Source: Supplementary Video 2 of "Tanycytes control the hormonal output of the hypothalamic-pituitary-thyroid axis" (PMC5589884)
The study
The authors use acute mouse brain slices and genetically modified mice to ask whether tanycytes, specialised glial cells lining the floor and lower walls of the third ventricle, react to thyrotropin-releasing hormone (TRH), and what this means for the hormone axis.

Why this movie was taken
It is the drug-treated member of a set of slice recordings. A C57Bl/6 mouse received a viral vector for the calcium sensor GCaMP6s in the lateral ventricle 2 weeks earlier. The slice, which includes the median eminence, is perfused with midazolam (500 µM), a TRH receptor antagonist, and taltirelin (33 µM), a TRH receptor agonist, is added to the bath. By the methods, stimuli last 15 s and start about 1 min into recording. Single panel, false-colour fluorescence intensity (apparently blue low, green to red higher); brighter sensor signal means higher calcium. Stated real time 5 min at 1 picture per second, but the file has only about 75 frames, so the frame interval is uncertain. No clock or scale bar is visible.

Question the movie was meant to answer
What does calcium in the tanycytes do when taltirelin is given in the presence of midazolam, and where?

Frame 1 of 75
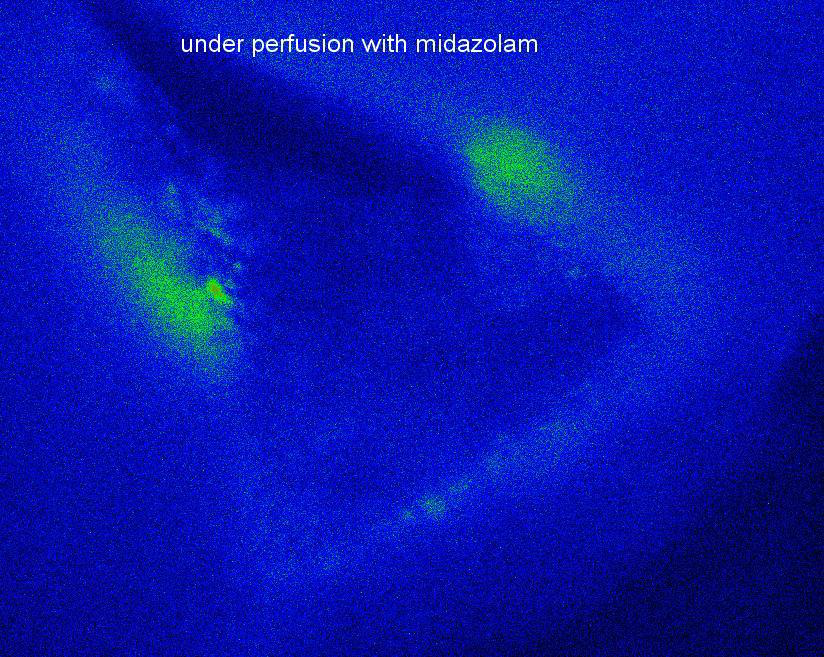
Tanycytes are glial cells whose bodies line the floor and lower walls of the third ventricle and whose long processes run into the hypothalamus or, in the median eminence, down to the portal capillaries. TRH axons end near those capillaries and release the hormone that drives pituitary TSH secretion, so tanycyte endfeet are well placed to influence how much TRH gets through. TRH receptors typically couple to Gq: phospholipase C makes IP3, which releases calcium from the endoplasmic reticulum. Taltirelin, a degradation-resistant TRH analogue, should trigger this if tanycytes carry the receptor; midazolam tests whether receptor block prevents it.

The slice is now at its pre-stimulus baseline, with midazolam already present. GCaMP6s outlines the tissue around the dark space that is probably the ventricular lumen: two strong patches on opposite walls, and a weaker band with a few brighter spots along the probable floor, next to the median eminence. One roughly cell-sized spot at the wall's edge is brightest. It could be a cell with high resting calcium, heavy sensor expression or a damaged cell; a single frame cannot separate these. The patches likewise mix uneven viral transduction with calcium level, and out-of-focus light blurs individual cells, so only changes from this baseline will be informative.

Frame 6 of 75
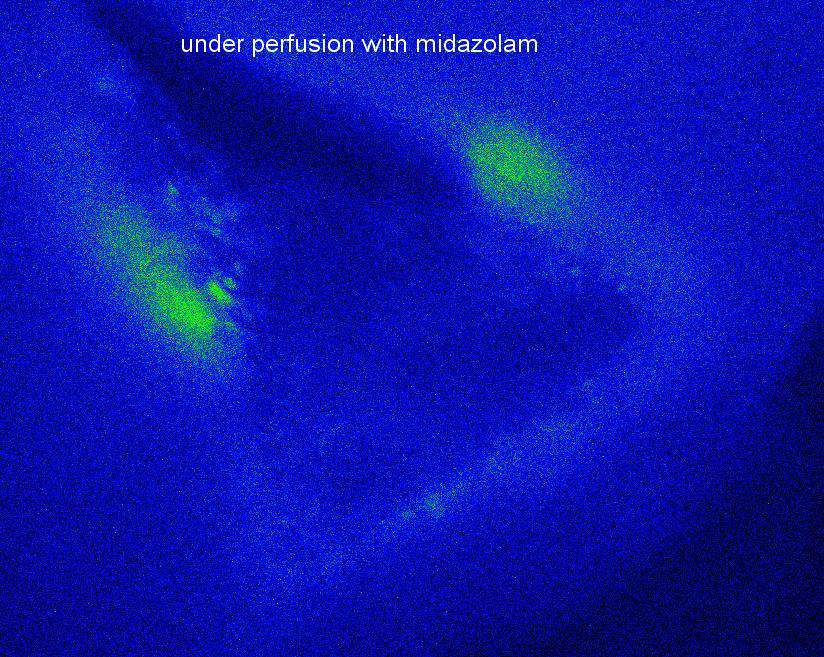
A few cells at one ventricular wall are showing local calcium activity, although taltirelin has probably not yet been added (no label marks it, and frame timing is uncertain). The brightest cell stays high for the first frames, then its GCaMP6s signal falls. As it declines, one or two small neighbours on its lumen side brighten and then partly fade. By the end, the lower part of the adjoining diffuse patch is brighter, perhaps from out-of-focus cells or processes. The opposite wall and the floor by the median eminence hardly change.

The falling signal argues against heavy expression alone, or a dead cell with fixed high calcium, as the explanation for the bright spot. Spontaneous IP3-driven release from the endoplasmic reticulum is plausible. Tanycytes are known to be coupled by connexin 43 gap junctions and to respond to ATP, so the neighbours could be linked, but independent firing fits equally well. Midazolam evidently does not silence all calcium activity, so this flicker must be discounted when judging the taltirelin response.

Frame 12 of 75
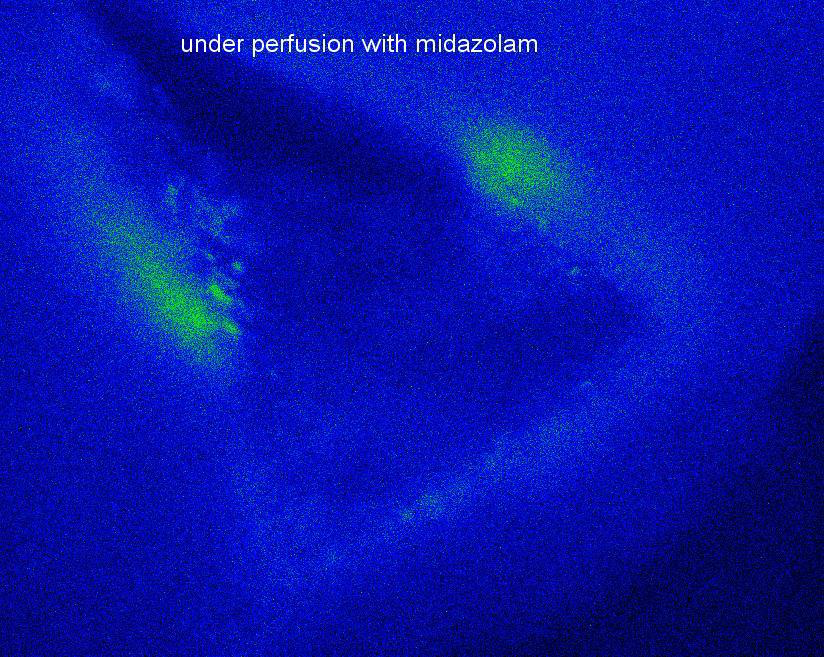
Single cells at both ventricular walls keep firing separate calcium transients, with the on-screen label still naming only midazolam. Just below the previously bright cell, a neighbour's GCaMP6s signal rises over about two frames, then declines more slowly, staying above its starting level. That earlier cell holds a moderate signal throughout. As the neighbour declines, a smaller cell nearer the lumen brightens and begins to fade. On the opposite wall, one spot flashes for a single frame, and later small spots light along the lower edge of the diffuse patch. The median eminence floor shows no sustained rise.

A fast rise and slower decay fit a brief release from stores followed by calcium clearance, slowed by GCaMP6s kinetics. The scattered timing, with no front passing from cell to cell, favours largely independent firing over a coupled wave, although local ATP signalling remains possible. If 75 frames span the stated 5 min, each is about 4 s, so this probably still precedes taltirelin. A drug response should stand out as more synchronous or widespread.

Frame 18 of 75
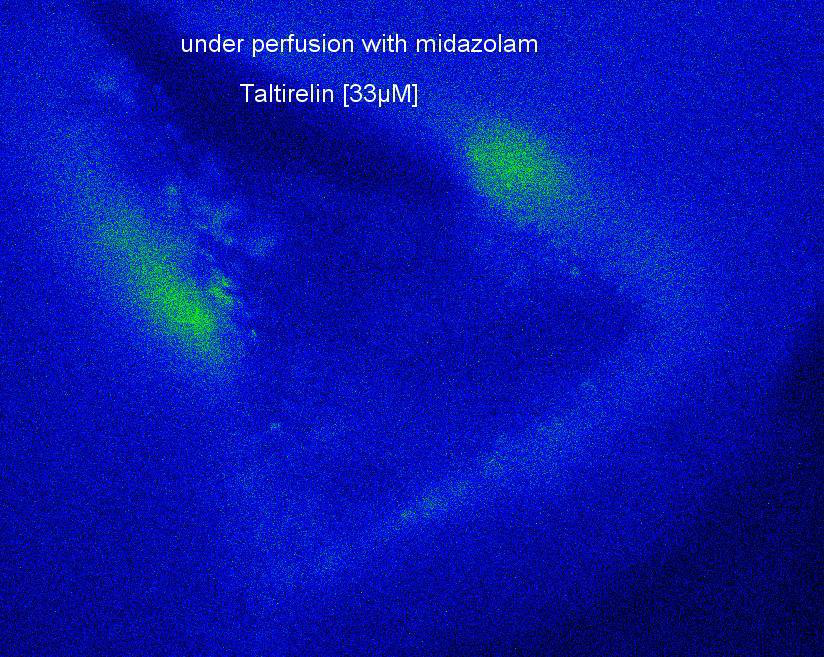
Taltirelin is now labelled as present, but in the first three labelled frames tanycytes with their TRH receptors blocked show no coordinated calcium rise. Both wall patches and the median eminence floor keep about their baseline GCaMP6s signal. The label appears at frame 16, which fits a start near 1 min at about 4 s per frame, so only some 8–12 s of exposure is covered. Bath exchange may still be incomplete, and it is too early to call the response blocked.

The scattered activity continues. On the more active wall, the two recently firing cells return toward rest, as expected when calcium is pumped back into stores or out of the cell. A dim, blurred patch on their lumen side brightens and persists, but it was emerging before the label, so taltirelin need not have caused it; it may be an out-of-focus cell or material shifting into view. On the opposite wall, small spots flare and fade both before and around the label.

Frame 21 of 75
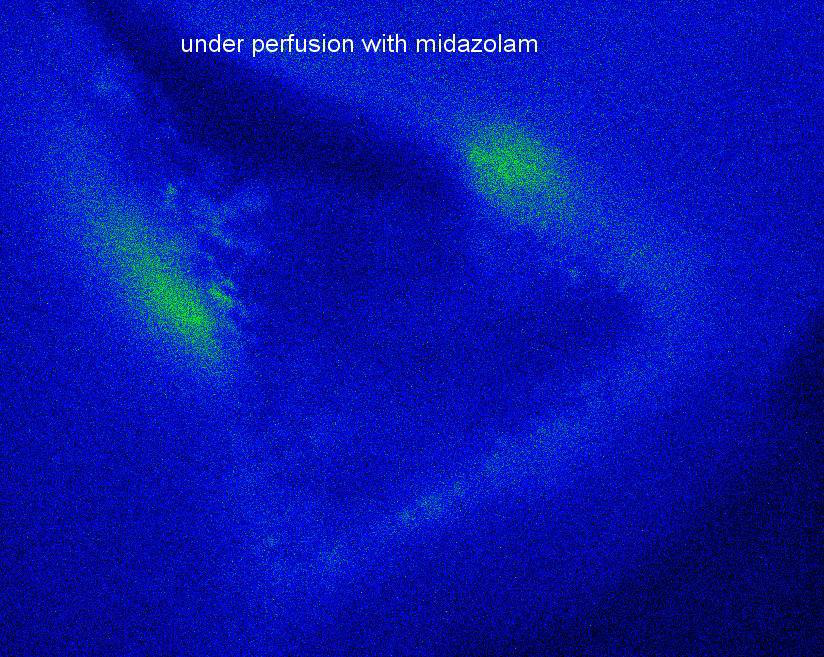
The tanycytes have now been through the whole labelled taltirelin pulse without a coordinated calcium rise. The label is gone in this frame after five frames, or about 20 s at 4 s per frame, roughly the stated 15 s stimulus. GCaMP6s in both wall patches and along the median eminence floor stays near baseline. In the paired recordings of this same slice, before midazolam and after its washout, the whole floor is already rising at this point. Its silence here therefore fits blocked TRH receptors: without Gq activation, little IP3 forms and the stores stay closed. A response that is slowed rather than abolished could still appear.

Only scattered cells flicker. On the more active wall, one small spot flashes and dims within about two frames, and another nearer the lumen fades. A faint spot at the floor's end next to this wall brightens for two frames, then weakens. These resemble the activity before the drug, so they are probably spontaneous. The blurred patch on the lumen side dims and then reappears with a different outline, which favours drifting or out-of-focus material over a sustained cellular response.

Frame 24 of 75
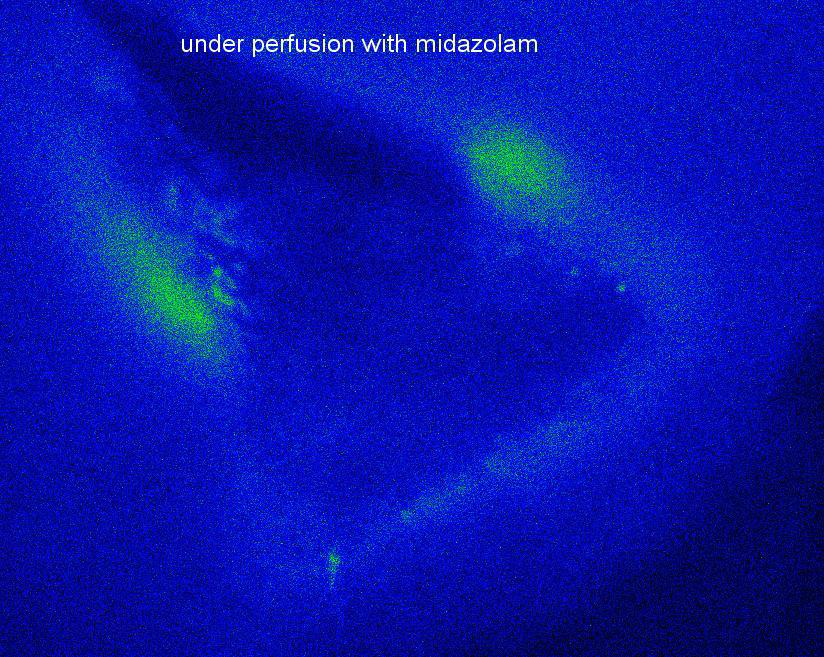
Tanycytes along the whole median eminence floor have just begun a weak calcium rise together, and one cell at the floor's end next to the more active wall fires strongly. The floor's mean GCaMP6s signal steps up in this single frame by about seven times its baseline fluctuation. Every stretch of the floor rises at once, while both wall patches stay at rest. The strong cell jumps from near background with a short tail pointing away from the lumen, as expected if calcium also rose in the first part of a tanycyte's basal process.

This is about 30 s after the taltirelin label at 4 s per frame. In the recordings of this same slice without midazolam, the same floor responds about 12–16 s earlier and far more strongly. A delayed, mostly blocked TRH receptor response is therefore likelier than chance firing: with most receptors occupied, IP3 would probably build up slowly before it opens the stores.

Smaller events continue elsewhere. At the lower end of the less active wall, a small cell brightens over three frames, and on the other wall small lumen-edge spots strengthen.

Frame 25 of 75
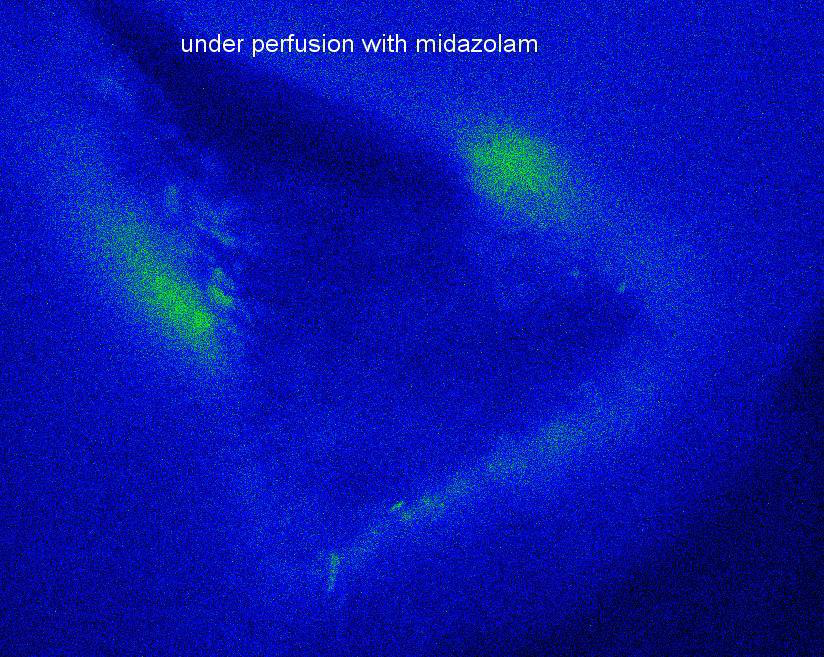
The calcium rise along the median eminence floor nearly doubles within one frame and still covers its whole length, as expected when a shared stimulus reaches all the tanycytes rather than a wave crossing them. The GCaMP6s gain is somewhat larger toward the end by the less active wall. On top of this diffuse rise, a small elongated spot appears at the lumen edge and its neighbours strengthen, so some floor cells respond more than others. The cell at the end next to the more active wall stays active, but its signal now spreads evenly from the body down the tail. That supports a tanycyte whose calcium rise has extended into its basal process, toward the portal capillaries.

The walls do not join in: small spots on both fade, and the main patches stay near baseline. This slice's walls also show no clear response of their own to taltirelin when midazolam is absent, so their silence says nothing about the block. In other work, β2-tanycytes, the median eminence type, express low levels of the TRH receptor gene (PMC6603095), which fits a floor-only effect. Residual signalling through Gq and IP3 is the best explanation. ATP spreading from one cell would not raise every stretch at once.

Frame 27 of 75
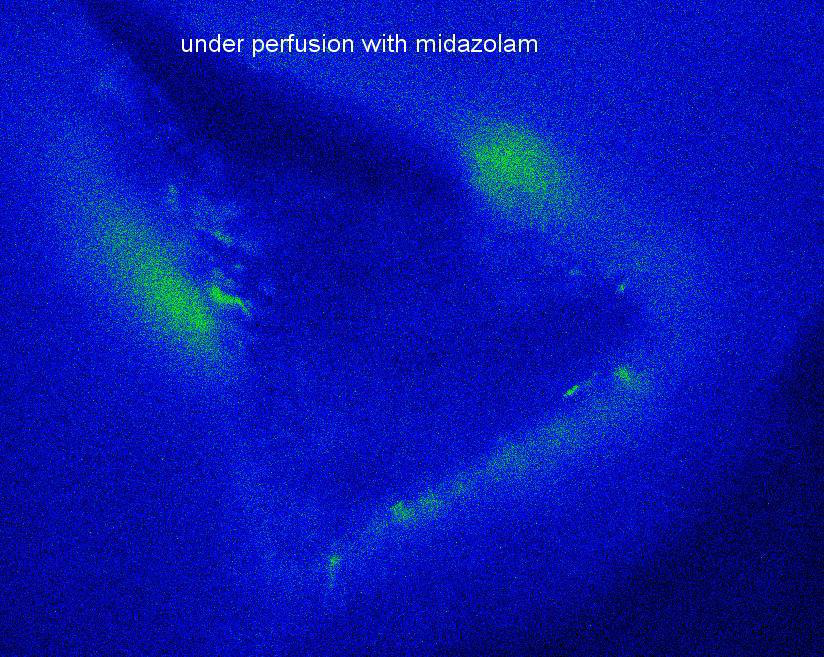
The calcium rise along the median eminence floor reaches its plateau, with all stretches raised together and bright single cells added at different times. The mean GCaMP6s signal levels off over these two frames at roughly a tenth of the fluorescence rise this same floor gives without midazolam. The sensor is not linear, so calcium itself may be reduced less than tenfold. A small plateau fits a few unblocked TRH receptors producing limited IP3, about 45 s after the label.

At the end by the less active wall, a cell-sized spot brightens over two frames, and an elongated one on its lumen side appears abruptly. The early lumen-edge spot peaks and softens, while the cell at the opposite end shifts its signal back toward its body. These staggered cells probably differ in receptor number or threshold. The diffuse rise beneath them has no travelling front, and nothing similar occurred before the drug, so clustered spontaneous firing is a poor explanation.

At the more active wall, a lumen-edge cell also brightens and its signal lengthens toward the lumen, but both main wall patches stay near baseline. The response is weak and confined to the floor.

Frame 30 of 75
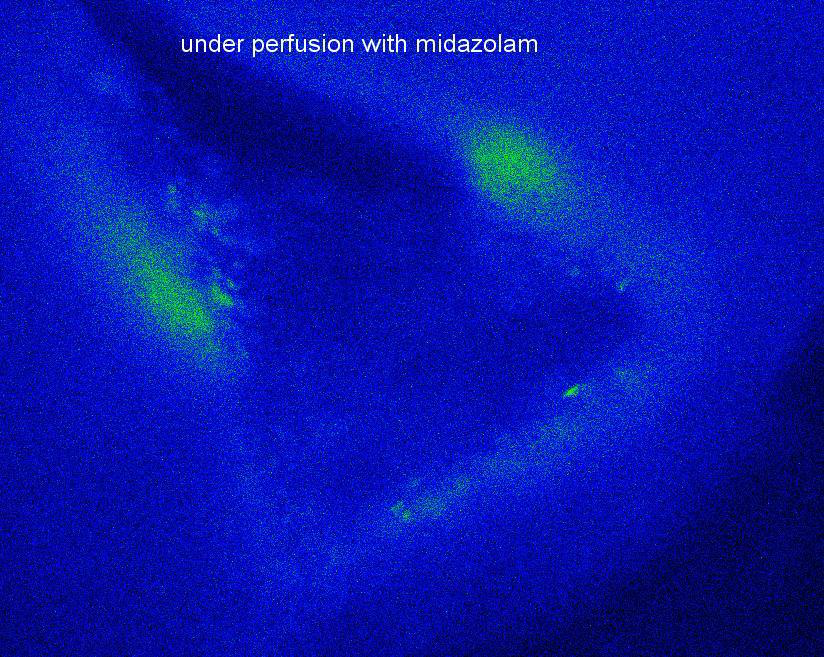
The calcium rise along the median eminence floor has passed its peak and begins to fall, probably as tanycytes return calcium to stores or pump it out faster than new release replaces it. Mean GCaMP6s over the floor holds for one more frame, then drops to about two thirds of its plateau. It is still well above baseline, and recovery is fastest at the end next to the more active wall. There the tailed cell weakens first at the body, lingers briefly along its process, and is near background two frames after it was last strong. At the other end, the cell-sized spot holds for two frames before fading.

Without midazolam, this same floor is still close to its maximum at this time. The surviving response is therefore both smaller and briefer, as expected if the few active receptors stop signalling once taltirelin washes out.

Two small spots remain at the early-recovering end. The elongated spot on the floor's lumen side strengthens and stays high, so this cell keeps its calcium up while the cells around it recover. On the more active wall, the elongated lumen-edge signal shrinks back and dims, while the main wall patches show no coordinated rise.

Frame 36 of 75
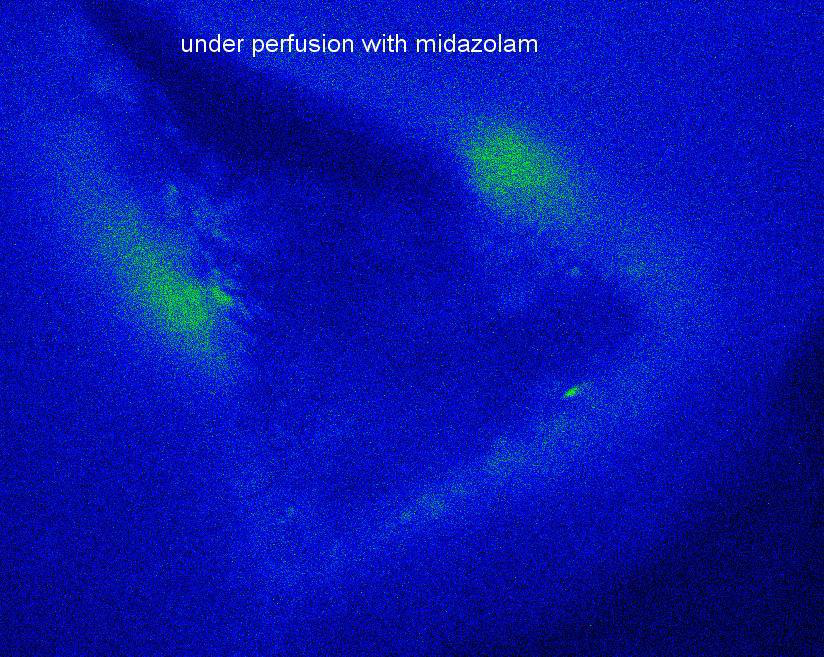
The tanycytes of the median eminence floor are still bringing their calcium down, about 80 s after the taltirelin label at 4 s per frame. The last bright spots at the end next to the more active wall fade within two frames. The GCaMP6s band declines slowly and is left at about a third of its peak, recovering last toward the less active wall. No second rise follows, so the signalling that escaped midazolam was a single, slowly decaying episode.

The elongated spot on the floor's lumen side keeps a steady high signal throughout, now for about 40 s. In this same slice without midazolam, a spot of the same place and shape lights after taltirelin and outlasts the floor's response, so this is probably a taltirelin-responsive cell with slow recovery rather than settled debris.

On the less active wall, a cell-sized spot at the lumen side of the patch appears within one frame, weakens over the next two and is gone. Its neighbours do not follow, which fits a brief store release in one cell, probably spontaneous. On the other wall, the lumen-edge cell stays up while a narrow extension toward the lumen brightens and then fades, perhaps calcium in an apical protrusion or a neighbouring cell.

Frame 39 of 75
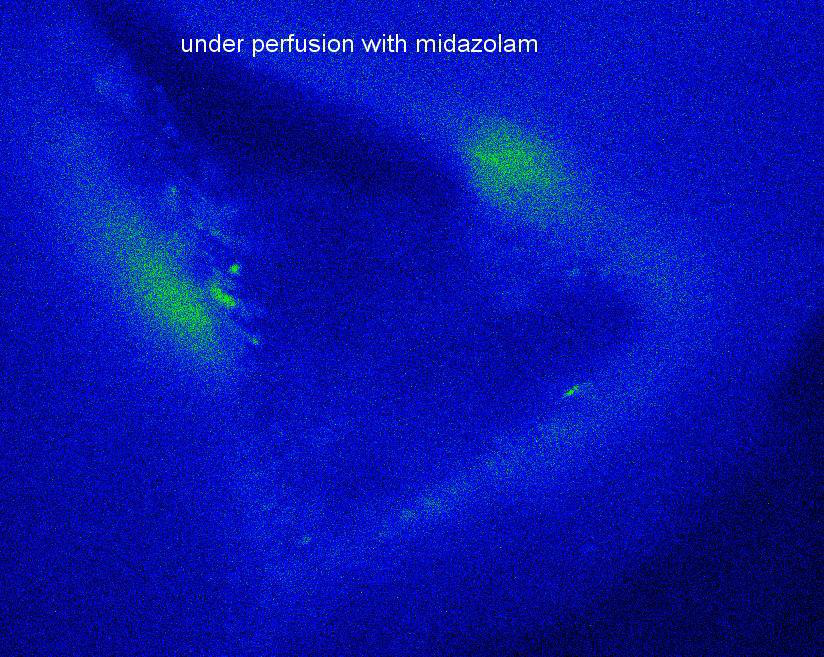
A small group of cells at the lumen edge of the more active wall is firing again, while the median eminence floor finishes returning close to its resting calcium, about 90 s after the taltirelin label at 4 s per frame. Two small spots rise in the same frame, one on each side of the persistently active cell. The upper one soon weakens. The lower one lengthens into a hook, then shrinks back, as if calcium briefly filled a process or an adjoining cell. The central cell strengthens over the last two frames, and a separate spot beyond it flashes on at the end.

This clustering within about 12 s makes local coupling, by released ATP or gap junctions, more plausible here than the earlier scattered firing did, though coincidence remains possible. The same site was active before taltirelin, so TRH receptor signalling is not needed to explain it.

Near the floor's end next to this wall, different small spots flash in successive frames without recruiting the GCaMP6s band. The elongated spot on the floor's lumen side, near the other end, persists but starts to weaken, so that cell is only now beginning to recover.

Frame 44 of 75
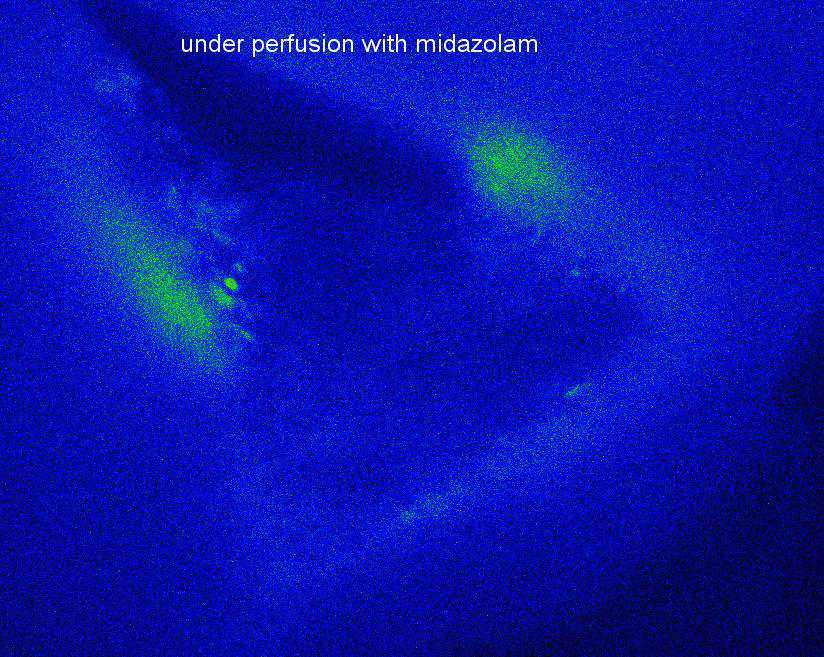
Calcium in the small cell group on the more active wall settles and then rises again in a different member, so this site fires repeatedly rather than giving one drug-locked response. The upper spot fades over about three frames and the central cell dims more slowly, as expected when calcium is cleared after release. In the current frame, about 110 s after the taltirelin label at 4 s per frame, a compact spot beside the central cell goes from near background to the brightest in the field within one frame. A lower neighbour also reappears as a short streak. Two cells rising together keeps local ATP or gap-junction coupling possible, though coincidence is not excluded.

The long-lasting elongated spot on the floor's lumen side dims unevenly to around half its plateau, with a small rebound in the current frame. Such gradual recovery fits a living cell clearing calcium better than settled debris, and is much slower than the diffuse floor response around it.

A lumen-edge spot on the opposite wall peaks for one frame. The median eminence floor stays near baseline, with no second coordinated rise.

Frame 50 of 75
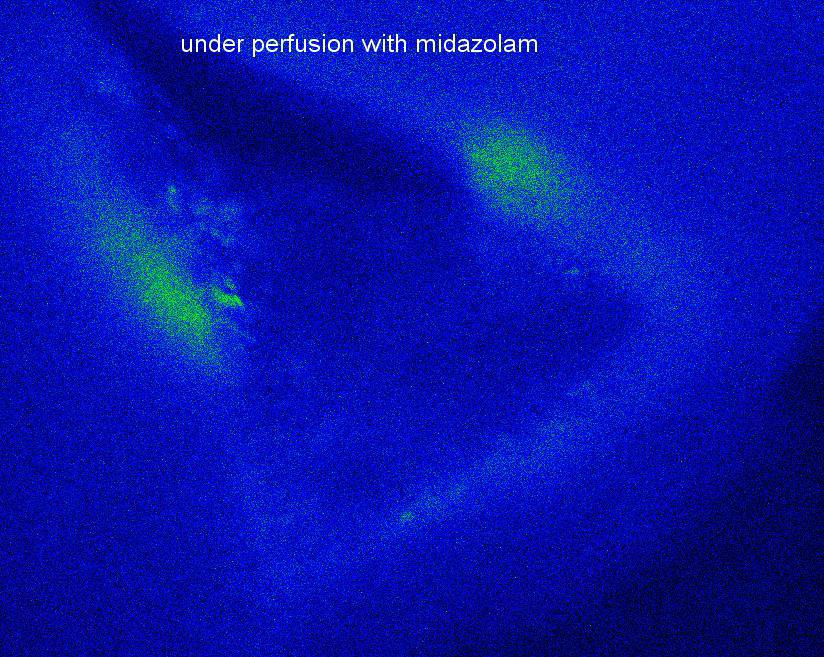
The cell group at the lumen edge of the more active wall keeps taking turns firing calcium transients, now about 135 s after the taltirelin label at 4 s per frame. The compact cell stays high for one more frame, then its GCaMP6s signal falls as calcium is cleared. The lower neighbour peaks as this decline begins and fades by the third frame, just as a cell farther up the wall brightens briefly. The central cell then strengthens, and its signal extends toward the lumen over the last two frames, as if calcium had filled its apical end or an adjoining cell.

The peaks jump down, up and back to the middle, so they trace no simple advancing wave. Independent oscillators fit well, although at this sampling a fast ATP or gap-junction signal between cells could be missed.

On the floor's lumen side, near the less active wall, the long-lasting elongated cell finally recovers: it holds at about half its plateau for several frames, then drops close to rest, some 90 s after it lit. One small spot stays lit toward the other end. The median eminence band between them shows no coordinated rise, so nothing here points to renewed TRH receptor signalling.

